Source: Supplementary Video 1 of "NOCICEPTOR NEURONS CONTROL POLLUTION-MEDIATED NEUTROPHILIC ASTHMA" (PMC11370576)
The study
The authors give mice an allergen (ovalbumin, OVA) with or without fine particulate matter (FPM) to model pollution-exacerbated asthma, and test what nociceptor sensory neurons do in the airway inflammation.

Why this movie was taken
It is intravital spinning-disk confocal imaging through a lung window in anaesthetised, ventilated mice, on day 17, after intranasal challenges on days 14-16. Red is PKH26, a membrane dye given intranasally on day 10 to label phagocytes; the authors treat the red cells as alveolar macrophages. Images are maximum-intensity projections of z-stacks. Clips appear to follow one another, each with a label at the bottom left: the first frame reads Nav1.8WT control (littermate with nociceptors), the last Nav1.8DTA OVA+FPM (nociceptors ablated). A Nav1.8WT OVA+FPM clip probably lies between; this is unsure. The printed clock reads 00:00:00:00 in the first frame and 01:00:00:00 in the last, about 1 h per clip, probably restarting with each. Frame interval not stated. Scale bar probably 20 µm (from the matching figure).

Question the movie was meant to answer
How do alveolar macrophages move over an hour, and does their movement differ between the labelled conditions?

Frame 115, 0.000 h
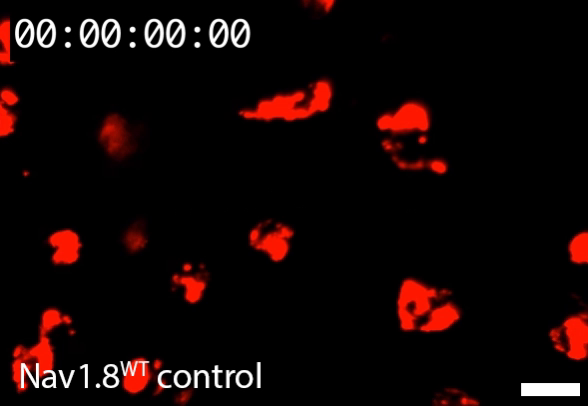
Alveolar macrophages live on the air side of the alveolar wall, where they crawl over the epithelium and clear inhaled particles, microbes and spent surfactant. These cells took up PKH26 a week earlier, so the dye marks phagocytes that were already in the airspaces before the day 14-16 challenges; later arrivals would be marked only if they acquired dye from other cells or debris. The epithelium, capillaries and nerves are unlabelled. Nav1.8-lineage nociceptors, whose cell bodies serving the lung lie mainly in the vagal ganglia, sense irritants and can release neuropeptides that act on immune cells. The experiment asks whether allergen plus particles, and loss of these neurons, change how the macrophages move.

In this control lung with nociceptors intact, the macrophages are scattered, mostly singly, as expected of residents spread across alveoli. Most are compact and roughly 10-20 µm across if the bar is 20 µm, while one is drawn out to about 30 µm with a tapered end, perhaps crawling or moulded to a curved wall. Dye sits in clumps and granules around dark gaps, suggesting internalised membrane in endosomes and lysosomes, with nuclei or vacuoles left unstained. Two dim, hazy cells probably lie deeper or hold less dye. Shape alone cannot establish motility; the following frames must test it.

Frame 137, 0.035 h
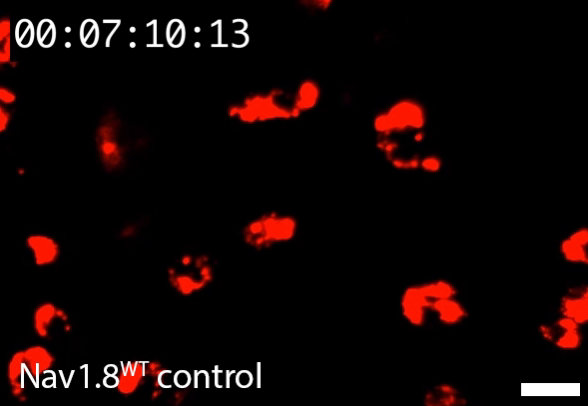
In about seven minutes on the printed clock, the control macrophages remodel their bodies much more than they travel, as expected of adherent residents probing the alveolar surface. The vacuolated cell and a small fragment shift together by 1-2 µm, so that much is probably tissue drift. Beyond it, the compact cell at the left edge crawls about 6 µm, close to 1 µm/min, and the elongated cell advances only 2-3 µm toward its tapered end while a dark gap opens behind its body, leaving a rounded rear lobe on a thin bridge. This supports slow crawling over simple moulding to a wall.

The central cell gathers its dye into one side, and the large lower cell changes from a closed ring to a horseshoe while staying put. Actomyosin-driven reshaping, which carries dye-loaded endosomes and lysosomes around nucleus or vacuoles, probably explains this, though rotation could contribute. One dim cell gains a bright spot and the other fades, probably through depth changes.

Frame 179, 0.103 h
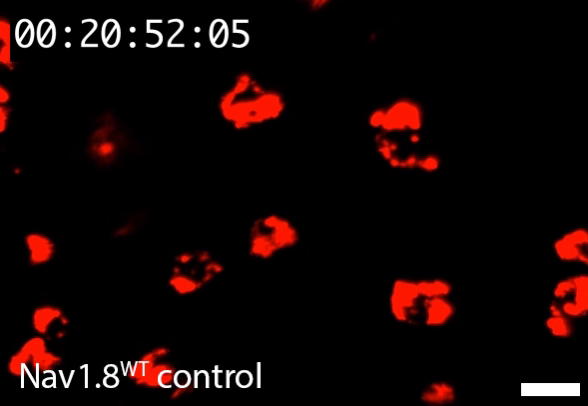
In about 14 minutes, the elongated control macrophage completes what looks like a crawling step by bringing its rear forward. Its front gains only about 1-2 µm beyond the shared 1 µm drift, while the rear lobe closes in by roughly 11 µm, shortening the cell from about 30 to 21 µm. The dark gap widens first, then the lobes rejoin and an arm curls around a dark space. Release of rear adhesions followed by actomyosin contraction probably explains this, with the dark space perhaps the nucleus or a vacuole.

The central macrophage rounds up and redistributes its dye around a dark core, moving only about 3-4 µm. The granular cell beside it stretches sideways about as far. The compact cell that crawled earlier now merely drifts, so its movement was a burst rather than steady migration. The vacuolated cell keeps its arrangement, making whole-tissue distortion an unlikely cause of its neighbours' remodelling. Motility therefore differs between cells and is intermittent even in this control lung.

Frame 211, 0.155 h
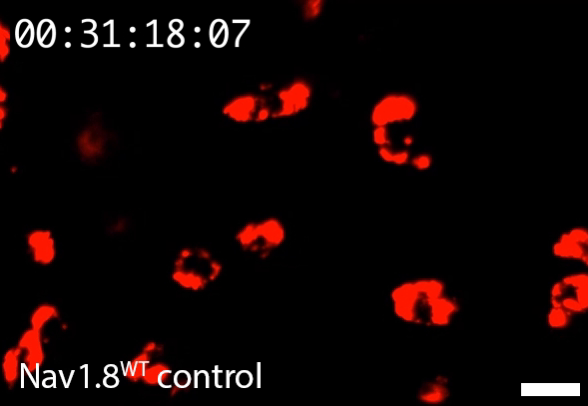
The elongated control macrophage turns around. Its body finishes moving away from the vacuolated cell at about 23-25 minutes, roughly 15 µm from where it began; then its former rear becomes the leading end and pushes out about 9 µm while the tapered end barely moves. The cell stretches back from about 21 to 30 µm, and its body centre moves some 7 µm back by 31 minutes. The body bulges first, then narrows, and only in the last few minutes splits its dye into two lobes with a sparse middle. A switch of actin-driven protrusion to the opposite end, with adhesion holding the other, probably explains this. The middle is probably a thin, dye-poor bridge or the nucleus rather than a division.

The central cell shifts about 4 µm toward its granular neighbour, sending out a faint protrusion before bright, dye-loaded compartments fill it, a small crawling step. The vacuolated cell, stable until now, gathers its granules into a crescent that joins its large cap, by clustering or fusion of endolysosomes. Two macrophages near the lower left edge come to touch or overlap; the projection cannot say which. The compact left-edge cell stays put.

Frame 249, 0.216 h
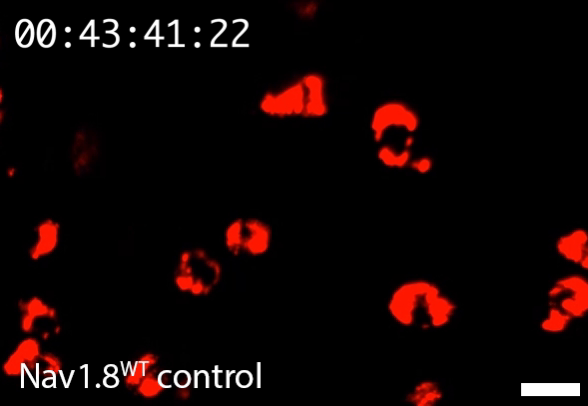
The elongated control macrophage keeps going in its reversed direction, toward the vacuolated cell, with another inchworm-like step. Over about 12 minutes its trailing end moves roughly 12 µm and its leading end about 5 µm, so the body shortens from about 30 to 23 µm and its midpoint travels around 9 µm, with little shared drift. The rear moves first, closing the gap, then the front makes most of its advance before the cell pauses at about 41-44 minutes. Since the turn its body centre has covered 17-18 µm in some 18 minutes, close to 1 µm/min, so this cell crawls much farther than its neighbours. The reapproaching lobes support stretching rather than division, with rear detachment and actomyosin contraction probably driving recovery.

The central cell's dye-poor space moves from one side to the opposite side within a few minutes, through rotation or organelle rearrangement, while the cell shifts 3-4 µm toward its granular neighbour. The compact left-edge cell resumes movement, about 3 µm, and narrows into a tapered tail. The two lower-left macrophages separate, so their apparent contact was temporary. The vacuolated cell stays in place, but its dye-filled crescent detaches from the cap, arguing against lasting fusion of those compartments.

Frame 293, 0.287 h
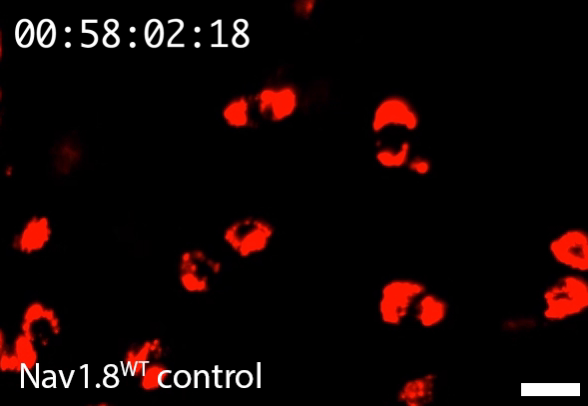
The elongated control macrophage reverses a second time, undoing the gain of its last run. The end facing away from the vacuolated cell leads by about 7 µm in the first five minutes, stretching the body to roughly 28 µm. The former front then catches up, leaving the midpoint about 11 µm back while the vacuolated neighbour stays put. Its polarity has probably flipped again, with protrusion and adhesion switching ends, so the cell shuttles along one line as if patrolling the same stretch of wall. A dye-poor gap reopens between its lobes, and a small bud rises from the middle, then rejoins the trailing lobe.

The central cell shifts about 3 µm away from its granular neighbour and returns, as its dye scatters and regathers around an off-centre dark space. The large lower cell's horseshoe parts into two masses; stretching or a dye-free nucleus explains this as well as division. Beside it a faint, narrow dye-bearing body appears after about 48 minutes, perhaps a thin extension or a cell rising into the imaged depth. The compact left-edge cell creeps about 3-4 µm and loses its tail. As this control hour ends, movement is active but mostly local.

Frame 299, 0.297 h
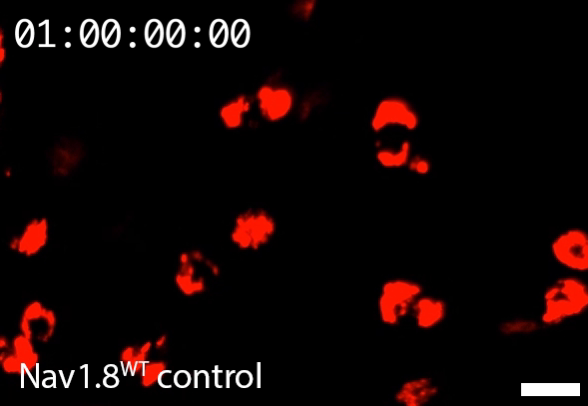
The central control macrophage covers the dye-poor space it had just opened and steps away from its granular neighbour, so organelle rearrangement and crawling again occur together. Within the first 40-80 s of this two-minute interval, its dye-loaded compartments spread across the dark space. The body rounds to about 14 µm and its centre moves roughly 3 µm, while the vacuolated cell stays almost still, so tissue drift does not explain the step. Actomyosin contraction probably repacks endosomes and lysosomes over the nucleus or a vacuole. The cell could also have rolled, hiding the space beneath dye in the projection.

The elongated cell creeps only about 1 µm further in its reversed direction as the notch in its trailing lobe fills. It has now shuttled through three legs, its body centre covering about 15, 18 and 14 µm, yet it ends only some 11 µm from its start before drift is allowed for. The large lower cell's two masses stay side by side, leaving division unsupported.

At one hour, this control lung provides a baseline of constant reshaping and mostly brief, reversible steps, with one much more mobile cell, against which the OVA+FPM cells can be compared.

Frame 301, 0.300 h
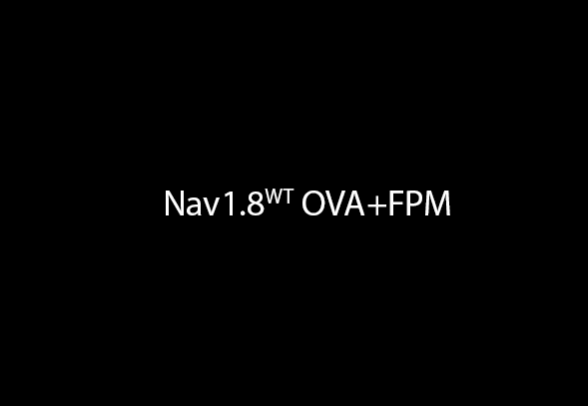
The macrophages of the control lung are no longer in view. This title card only introduces the next condition, so the missing dye signal says nothing about cell loss. It does confirm that a Nav1.8WT OVA+FPM clip follows, from a different mouse that keeps its nociceptors but has been challenged with allergen and particles. Individual cells therefore cannot be followed across the cut, and only their behaviour can be compared.

In such a lung, macrophages would probably be taking up particles while epithelial alarm signals, type 2 cytokines and perhaps nociceptor neuropeptides act on them. These inputs could speed crawling through chemotaxis, or slow it through stronger adhesion and a heavy particle load. The control cells' brief, reversible steps are the reference. Because allergen and particles come together, this clip alone cannot separate their effects; comparison with the nociceptor-ablated clip tests the neurons' part.

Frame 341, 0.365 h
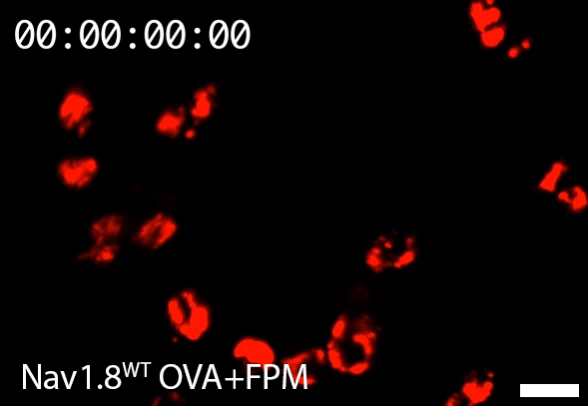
The macrophages of this challenged, nociceptor-intact lung are seen at the start of their hour, so the frame shows where they sit and how they are built, not yet how they move. About a dozen or more cells are in view, several in an arc around an unlabelled space some 80 µm wide. Mouse alveoli are only about 30 µm across (PMC12594175), so the arc is too wide for one alveolus; the cells probably sit in several neighbouring alveoli or around a larger duct, though without an epithelial marker this is a guess.

Most are compact, roughly 12-20 µm across. One holds its dye in a broken ring around a dark core about 9 µm wide, another is cleft by a narrow dark gap, and a third is a solid bean. The cores could be nuclei, vacuoles or particle-laden phagosomes, but control cells had them too, so they are not evidence of particle uptake. Small dye-bearing bodies beside some cells may be granules in thin extensions or shed debris. One field cannot show recruitment, and unlabelled inflammatory cells would be invisible.

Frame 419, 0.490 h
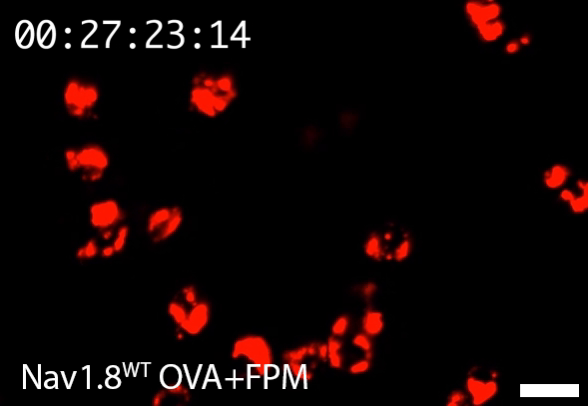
The challenged, nociceptor-intact macrophages also reshape more than they travel, much like control cells. The clearest mover is a pair of dye masses above the left group, which now looks like one stretched cell. Over 27 minutes its lobes join around a dark space by 9 minutes. Its rear then pulls in mainly between 14 and 18 minutes, briefly leaving a thin tail, and the body shortens from about 26 to 16 µm. Its midpoint shifts about 10 µm, but left-side neighbours shift 4 µm the same way, so perhaps 6 µm is crawling. Two cells merging remains possible.

One left-side neighbour narrows as a dye-bearing mass appears about 12 µm away, then regains it through a granular arm. An extension that retracts explains this, though captured debris could too. Below it, a dim cell brightens into a compact body beside a granular crescent, probably by changing depth. The lower ring loosens, while several other cells stay put.

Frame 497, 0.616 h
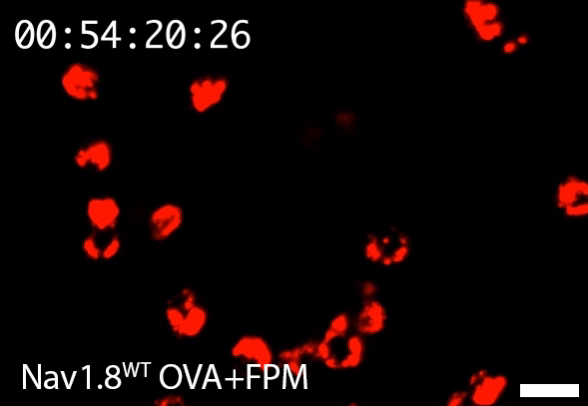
The challenged, nociceptor-intact macrophages keep remodelling in place, with brief, asynchronous moves of a few micrometres. At the right edge, two dye masses hold apart until about 36 minutes, connect by 40 and become one ring around a dark core by 45, as the outlying mass moves roughly 6 µm inward. One stretched cell contracting probably explains this, though the field edge hides part of it and two cells meeting remains possible.

The upper-left macrophage mostly waits, then moves about 5 µm away from the cell below between 40 and 50 minutes. Distant cells barely shift, so this is more likely crawling than field-wide drift. The cell below it arches and draws in its left granules, extends a short arm by 40 minutes, then retracts it.

Within five minutes, the scattered granules of the left-side crescent regroup into two arms, which persist beside the compact body. The two may be one cell around a nucleus or vacuole. The loosened lower ring tightens again, so its opening was reversible.

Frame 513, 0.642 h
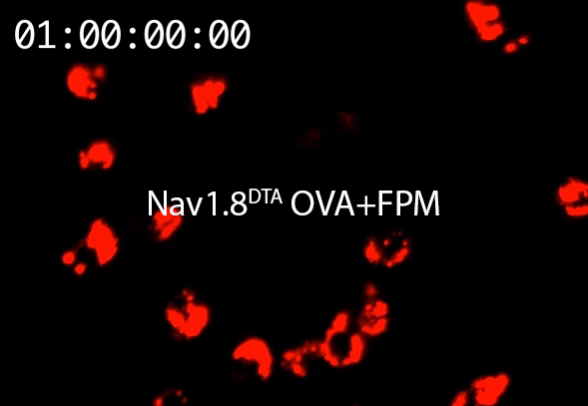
The compact macrophage at the left and the two dye-filled arms beside it now behave as one cell, supporting the earlier suggestion that they are a single macrophage around a nucleus or vacuole. The arms spread first. By about 57 minutes the left arm has moved outward on a thin dye-bearing thread as the main body follows. By 59 minutes the right arm has joined the body and the left arm has split into two lobes. The body's far edge advances about 7 µm in roughly four minutes while nearby cells shift only about 1 µm, so this is local crawling. Probably an actin-driven extension gripped the wall and actomyosin contraction drew the body forward; two touching cells are less likely.

The upper-left cell pushes out a small bud, while most others barely change. The new title only introduces the ablated mouse: these are still the nociceptor-intact, challenged cells. Their bursts resemble control in kind but are sparser. With shared drift removed, dye-bearing outlines ten minutes apart overlap by about 70%, against just under 60% in the control lung, and isolated cells typically move about 0.15 µm/min or less, against about 0.25. This field is therefore quieter, but one mouse cannot show that the challenge is why.

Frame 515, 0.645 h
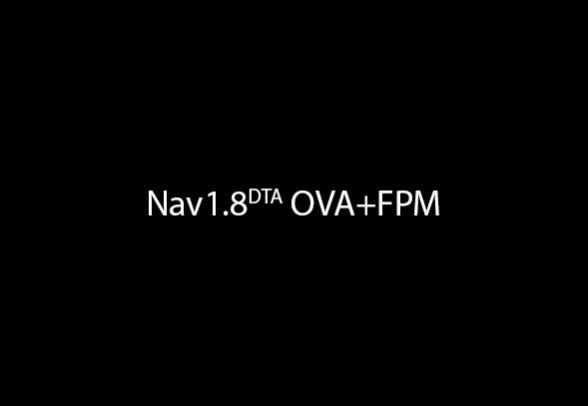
The macrophages of the challenged, nociceptor-intact lung have left view because this title card introduces the third condition; the missing PKH26 signal is not cell death or dye loss. The next cells come from another mouse, so only their behaviour can be compared.

In Nav1.8DTA mice, Nav1.8-lineage neurons make diphtheria toxin A chain, which stops protein synthesis by inactivating elongation factor 2 and kills them. Macrophages should be spared directly, so any change in their crawling would probably be indirect, through lost neuropeptides or altered epithelial and immune signals. In house-dust-mite airway inflammation, ablating a related nociceptor lineage cut infiltration by eosinophils, neutrophils, monocytes and T cells but not alveolar macrophage numbers (PMC8783686); it did not measure how those macrophages move. Ablation could therefore calm them, leave them unchanged, or free them to move more if neuropeptides normally restrain them. Lifelong neuron loss may also have changed the lung beforehand.

The nociceptor-intact OVA+FPM cells, with their local reshaping and brief steps, are the proper reference. Without a control-treated ablated lung, a difference could not be tied specifically to the challenge.

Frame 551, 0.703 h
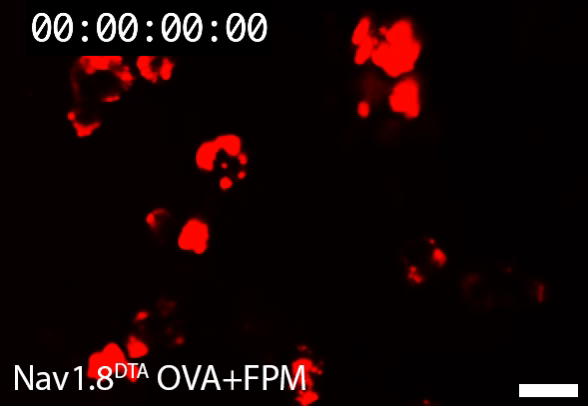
The macrophages of the challenged, nociceptor-ablated lung appear at the start of their hour, so this frame gives their positions and build but not yet their movement. Roughly ten cells or cell groups are present, some single and some clustered, so dye-bearing phagocytes clearly persist without these neurons, though one field cannot show whether their number changed.

Several cells hold PKH26 at their margins. One, about 17-19 µm across, has a thick cap and separate granules around a dark space, while another carries only a few granules around an outline of about 14 µm. The dye probably sits in endosomes and lysosomes pushed aside by the nucleus or vacuoles. Similar gaps in both earlier lungs mean they cannot be credited to neuron loss or particle uptake. The faintest cells may lie deeper, hold less dye, or have acquired it secondhand. In the brightest cluster, masses of 10-19 µm touch or overlap in projection; whether they separate or move together should show if they are distinct cells.

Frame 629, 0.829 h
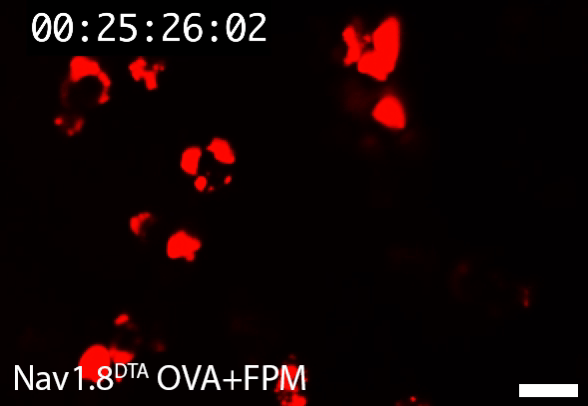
Without nociceptors, the challenged macrophages still reshape while most barely travel. A shared displacement of about 5 µm is probably tissue drift. In the brightest cluster, the lower cell stretches toward a 3-4 µm dye-filled body between about 12 and 16 minutes, touches it, and the body is drawn into the pointed edge by 18 minutes. The cell has shortened by 25 minutes but keeps a pointed corner on the opposite side. Actin-driven extension and actomyosin recoil could capture debris this way, but the body may have been the cell's own lobe, reabsorbed along a dim bridge. The same cell also moves a few micrometres from the mass above, supporting two distinct cells.

The ringed macrophage parts its dye cap into two masses by about 12 minutes, yet both remain around one dark core, suggesting rearrangement rather than division. At the lower left, a dye mass belonging to a granular cell comes to press against the large round cell from about 9 minutes. The small granular cell draws its dye inward into one bright spot by 20 minutes, then fades abruptly and is lost by 23-24. Its faint neighbour persists, so local movement out of the imaged depth is likely, although focus drift may contribute; death is not shown.

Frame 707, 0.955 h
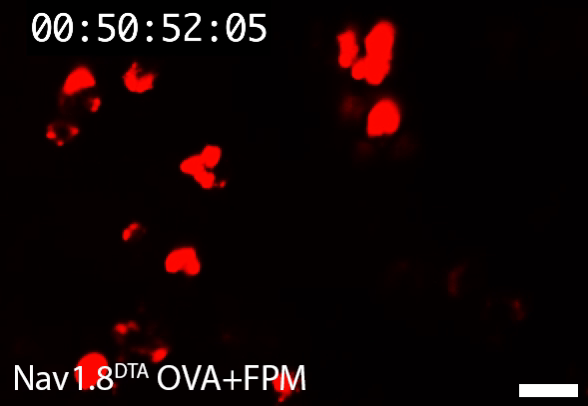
Without nociceptors, the challenged macrophages still alternate pauses with short bursts of crawling, beyond roughly 3 µm of shared drift. Beside the large round cell at the lower left, a granular macrophage pulls away: between about 28 and 34 minutes its upper and lower dye masses shift together by about 10 µm while the round cell stays put. Local crawling or cell rotation explains this better than tissue drift, and the opened gap shows that the contact was temporary. Its upper dye later gathers back near its first position. The compact cell below the ringed macrophage creeps about 4 µm between 29 and 39 minutes, then nearly stops.

The ringed macrophage gathers its masses twice. They join at about 36-38 minutes, part again by 40-45, and rejoin from 47 minutes as a three-lobed body that nearly covers its dark core. Such reversible gathering further weakens division as an explanation; actomyosin contraction probably repacks dye-loaded endolysosomes, although rolling could look similar. In the bright cluster, the lower cell rounds up by 29 minutes, then puts out a small dye-filled bud at 34-38 minutes and draws it back by 39. This cell can therefore take back a bud of its own, which makes the earlier body more likely to have been a lobe than debris.

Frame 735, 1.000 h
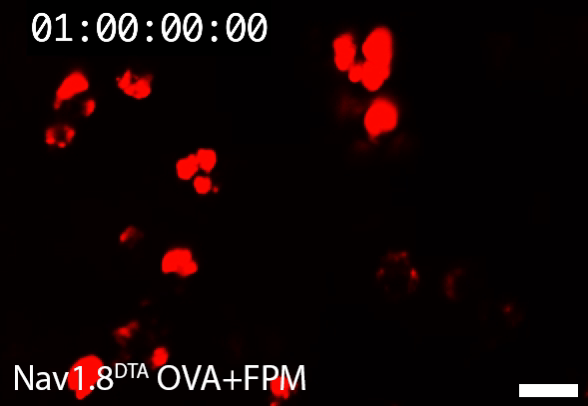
The ringed macrophage of this challenged, nociceptor-ablated lung undoes its recent gathering. Its lower lobe narrows at the neck from about 54 minutes and has parted from the upper two by the hour, reopening the dark core. The three masses, each 6-8 µm, keep nearly the same 15-16 µm footprint, so dye-loaded endolysosomes probably shifted around a nucleus or vacuoles; division remains unsupported, though dye-poor bridges are invisible here.

A faint macrophage, about 14 µm across with granules around its rim, comes into view after 55 minutes while its dim neighbours do not brighten, suggesting that it moved into the imaged depth. It lies where the lost granular cell would be after the shared drift, so it is probably that cell, which weakens death as the explanation. The upper-left capped cell extends a short tongue, but most cells only drift 1-2 µm.

In all three lungs, macrophages mostly reshape locally and make brief steps, but not to the same extent. With drift removed, outlines ten minutes apart overlap by about 70% in both challenged lungs and just under 60% in control, so the control field is the most active and the two challenged fields look alike. With one field each, neither challenge nor ablation can be credited; tracking across mice must decide.

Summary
Alveolar macrophages crawl on the airspace side of the alveolar wall and clear inhaled material. PKH26, given before the challenges, follows dye-loaded phagocytes and their internal compartments. Times are from each clip's clock, which restarts for each mouse.

In the control lung, cells reshaped constantly and most travelled little. The elongated macrophage was the exception: its body centre moved about 15 µm one way by 23 min, turned and moved about 18 µm back by 41 min in inchworm-like steps, then turned again and covered about 14 µm by 60 min.

In the challenged, nociceptor-intact lung, a stretched cell shortened at 14-18 min, dye masses formed a ring at 36-45 min, and a left-side cell advanced about 7 µm near 56-60 min.

In the challenged, nociceptor-ablated lung, a cell took in or reabsorbed a small dye-filled body at 12-18 min, a granular cell moved about 10 µm at 28-34 min, and the ringed cell gathered its dye masses at 36-38 min, parted them, gathered them again from 47 min and parted them by 60 min. Cycles of actin-driven protrusion and actomyosin contraction probably underlie these changes.

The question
The movie answers this partly. It shows clearly how the macrophages move: they remodel in place, pause, and make short, often reversible steps of a few micrometres, occasionally about 10 µm; one control cell shuttled over 15-18 µm at up to about 1 µm/min. The control frames up to 0.297 h show this best, especially 0.103, 0.216 and 0.287 h; 0.490-0.642 h show it with challenge, and 0.829-1.000 h with challenge and ablation.

The fields are not equally active. With shared drift removed, dye-bearing outlines ten minutes apart overlap by just under 60% in control and about 70% in both challenged lungs, and isolated cells typically move about 0.25 µm/min in control against about 0.15 or less in the others. The two challenged fields are hard to tell apart. This suggests less movement with OVA+FPM and no visible rescue by ablation, but it does not establish either: each condition has one field and only three to seven cells isolated enough to track. The label does not say what the control mice received, and no control-treated ablated lung is shown. Drift also builds up to about 9 µm over the ablated hour. Alveolar macrophages moved faster 24 h after inhaled nanoparticles in another study (PMC12594175), so the direction here needs drift-corrected tracking across several mice.

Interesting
First, the elongated control macrophage moved its two ends in turn and reversed twice, near 23 and 43 min (0.103-0.297 h). It may patrol by switching polarity, or be confined by alveolar walls. I am fairly sure of the reversals, not their cause. Imaging an actin reporter with labelled epithelium, with and without myosin inhibition, would test this.

Second, dye masses split and regathered around dark spaces in all three lungs, as in the ringed cell (0.829-1.000 h). Endolysosomes probably shift around a nucleus or vacuole; I am moderately sure, because rolling could look similar. Nuclear, lysosomal and plasma-membrane markers would separate these.

Third, a small dye-filled body disappeared into a macrophage of the ablated lung (about 12-18 min, before 0.829 h). It could be captured debris, which would also mean that dye can pass between phagocytes, or the cell's own lobe. The same cell put out a bud and drew it back at 34-39 min, so I lean toward the lobe. Two-colour labelled macrophages with a membrane reporter would show transfer, and comparing several mice would show whether its frequency depends on nociceptors.

